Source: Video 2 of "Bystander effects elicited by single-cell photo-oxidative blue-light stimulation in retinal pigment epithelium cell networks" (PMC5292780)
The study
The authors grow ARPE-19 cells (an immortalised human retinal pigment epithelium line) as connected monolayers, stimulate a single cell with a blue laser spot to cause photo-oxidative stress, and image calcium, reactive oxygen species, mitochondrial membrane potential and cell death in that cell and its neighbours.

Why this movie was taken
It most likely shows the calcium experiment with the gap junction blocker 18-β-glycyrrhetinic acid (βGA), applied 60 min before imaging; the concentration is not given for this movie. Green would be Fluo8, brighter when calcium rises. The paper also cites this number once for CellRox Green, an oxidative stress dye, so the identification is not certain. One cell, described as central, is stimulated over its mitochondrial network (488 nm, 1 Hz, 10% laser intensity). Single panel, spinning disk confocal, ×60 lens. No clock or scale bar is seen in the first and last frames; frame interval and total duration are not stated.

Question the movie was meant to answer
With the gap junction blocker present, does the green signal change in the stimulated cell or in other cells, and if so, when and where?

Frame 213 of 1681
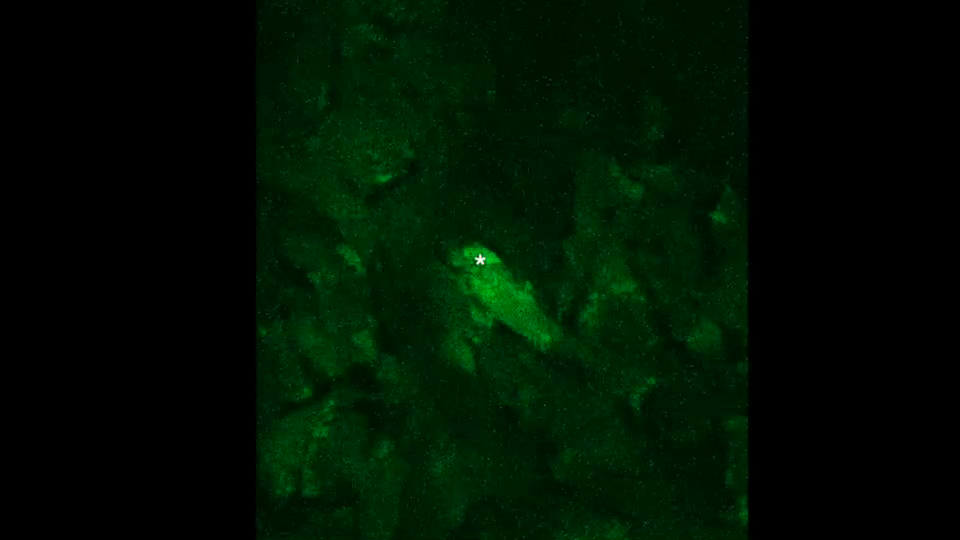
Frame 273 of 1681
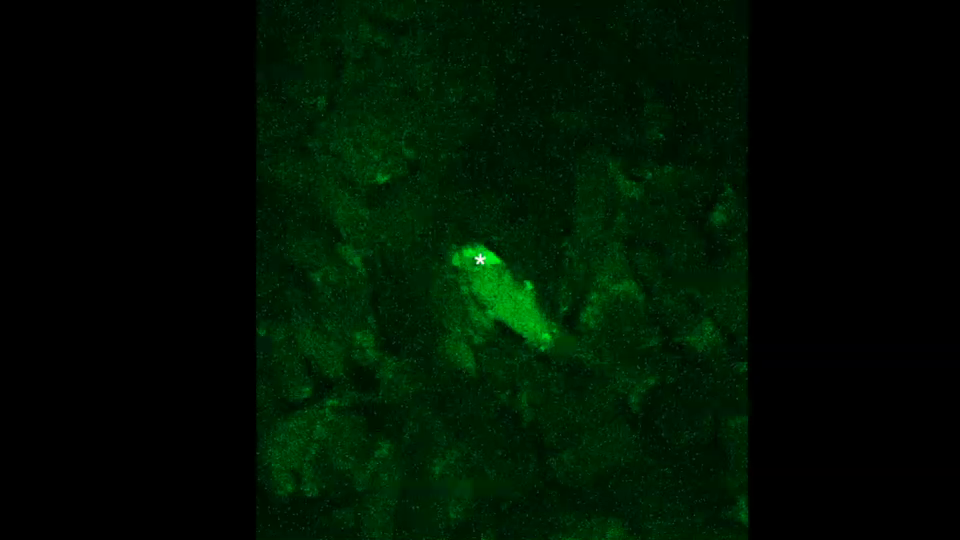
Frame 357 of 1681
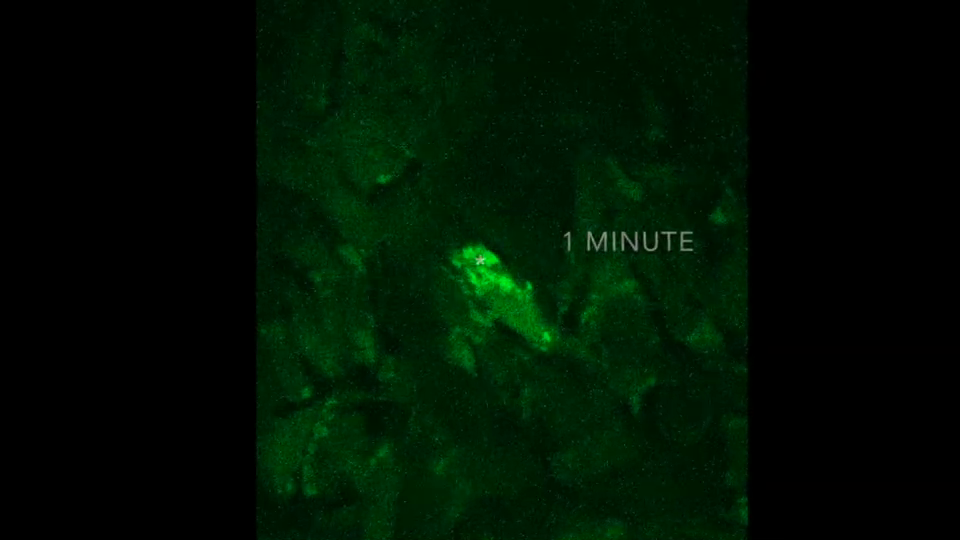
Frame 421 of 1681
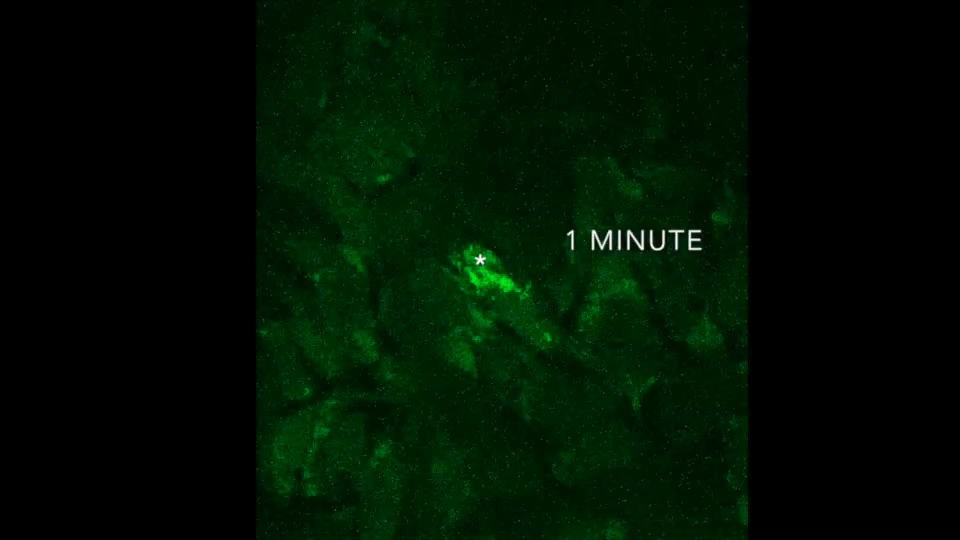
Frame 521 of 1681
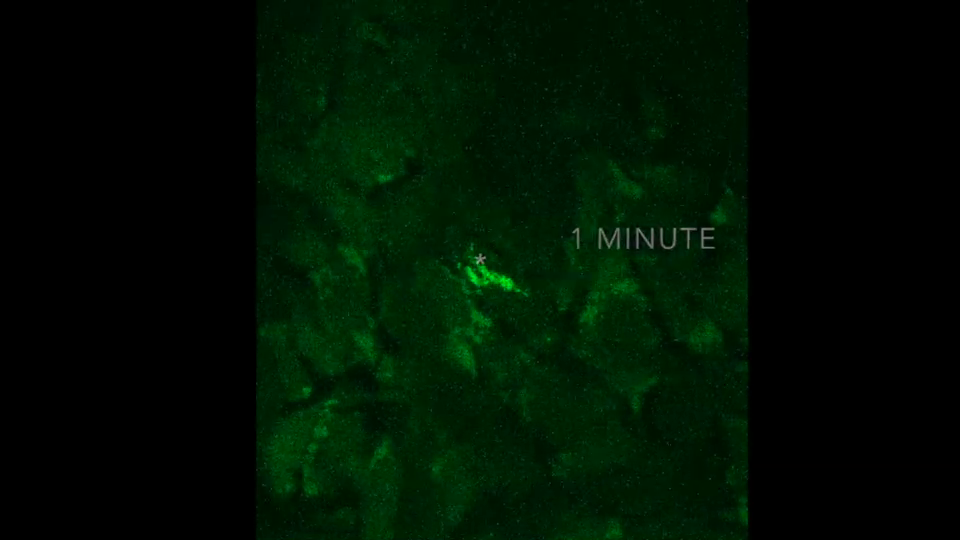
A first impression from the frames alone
Nucleus and organelle-rich band change in opposite directions, twice. As the nucleus starts to rise (about frames 178-213), the patchy cytoplasm dips by about 5-10%. When the nucleus falls (about frames 310-357), the same band brightens to about a third above its start. One soluble dye reporting one shared calcium level should move both compartments together. If some dye sits inside organelles, the dip could be stores or mitochondria losing calcium to the cytosol, and the later gain could be reuptake into mitochondria just before the cell empties. A uniform calcium rise followed by uniform leak does not predict this. Dye redistribution, thickness change and local bleaching by the laser are alternatives.

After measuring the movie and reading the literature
Bright organelles dim before later filling with calcium
In one pigment-epithelium cell hit with blue light, the bright zone beside the nucleus dimmed for several seconds as the calcium signal in the nucleus began to climb, and part of that zone lit up about a minute later as the nucleus faded; only the later step is already described in the paper, and the early dimming was not seen in the three other calcium-dye movies opened.

The first reader's two opposite changes are in the pixels of this one cell. The early one did not repeat in any of three other Fluo8 movies; the late one did in two of three and is already published. No organelle sensor, marker or calcium-insensitive trapped dye is available for this cell, so causes stay untested.

At rest the cell has a patchy bright zone between laser mark and nucleus. As the nuclear signal starts to climb, that zone dims. A patch touching the nucleus falls from 139 (SD 2.2 over ten baseline windows) to 123-126, and the upper zone from 124 to 117.5. Neighbours barely change; nothing slides in the plane. With pixels binned on independent frames, the brightest fifth loses 13.5 units while the dimmest gains 16; average cytoplasm hardly changes. A uniform rise of one soluble dye does not give that. Against it: the patch was chosen after viewing difference maps, was already sinking slightly, and compression blurs the timing.

Later the nucleus falls from 144 to 75 while the upper zone gains 24%, and 49% in pixels selected for it; the whole band gains 16%. The upper zone therefore does both. The patch that dipped most does not: it sinks to 77. The two maps are only loosely related (r = 0.40), so I no longer claim fully separate pools.

The late step is probably mitochondrial uptake, about 75%. In Videos 3 and 4 TMRM-marked mitochondria gain Fluo8 as the nucleus empties; Video 1 does not show it in the mean. The Figure 3 legend and Figure 4a report it, with this cell in Figure 3a. But Figure 4c reports no Fluo8-TMRM correlation at this blocker dose.

The early dip is in none of the text or figures I opened. In Videos 1, 3 and 4 cytoplasm and nucleus first rise together, though those cells lack a bright resting band. In two of two CellRox Green movies cytoplasm dims as nuclei brighten, so dye relocation can imitate this, though that dye binds DNA and carries colour bleed. Bleaching fits poorly, since loss peaks 24-40 pixels from the mark, but that zone is also brightest at rest.

My ranking for the dip: dye relocation 40%, store release 22%, out-of-plane change 21%, bleaching 13%. What remains new is one brief dimming in one cell, of modest interest.

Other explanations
For the early dip: 1) Dye relocation without organelle calcium loss, about 40%: mean cytoplasm constant while bright pixels lose and dim pixels gain. CellRox Green movies show the same geometry in 2 of 2 (55->49 with nucleus 19->35; 62->40 with nucleus 20->38); not a clean control, as CRG binds DNA and green carries TMRM colour bleed. 2) Calcium release from stores or mitochondria, about 22%: dip coincides with nuclear rise; no sensor test; 0 of 3 repeats. 3) Out-of-plane movement, thickness or shape change, about 21%: shift <=0.2 px and surround texture steady, but neither tests the cell's own depth. 4) Bleaching by the stimulus laser, about 13%: loss is largest 24-40 px from the mark and absent within 16 px, but that zone is also dimmer at rest, so distance and brightness are confounded, and the mark is an annotation. 5) Compression or overlay, about 4%. For the late gain: dye concentration in shrinking organelles or another organelle type, about 25% together; TMRM is retained during the gain in Video 3. Dye identity: CellRox Green <5%; Fig 3a lower row (Fluo8, 100 uM bGA) is this same cell, and CRG nuclei show nucleoli and lasting signal.

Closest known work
Nearest opened: PMC5292780 (source), same cell and same late cytosol-to-mitochondria sequence. PMC5680572 (opened, authors' commentary): cytosolic then mitochondrial Fluo8 rise and ER-mitochondria transfer. Left as new after both: only the brief early dimming of the bright zone in one cell, and that the patch dimming most does not fill later. Listed in searches but not opened: PMC7181174 (AM-loaded Mag-Fluo-4 in ER, dye leak), PMC8486552 (lysosomal and mitochondrial calcium in RPE under blue light, hours), PMC8818789 (mitochondrial calcium in cardiomyocytes). That AM dyes compartmentalise is established knowledge, not tested here.

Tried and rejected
Drift or focus of the field (surround shift <=0.1 px). Imaging bleaching (neighbours flat). Compression cycle as sole cause (baseline windows), although it blurs timing. Video 3's small early fall in mitochondrial green (46 to 43-45): follows TMRM colour bleed, which fell with it. Video 1's small fall before the rise affects all compartments. My stronger claim of two fully separate source and sink pools: narrowed, because the upper band both dips 5% and later gains, and the map relation is only r = 0.40. Searches found no report of the early dip, but match titles and abstracts only.

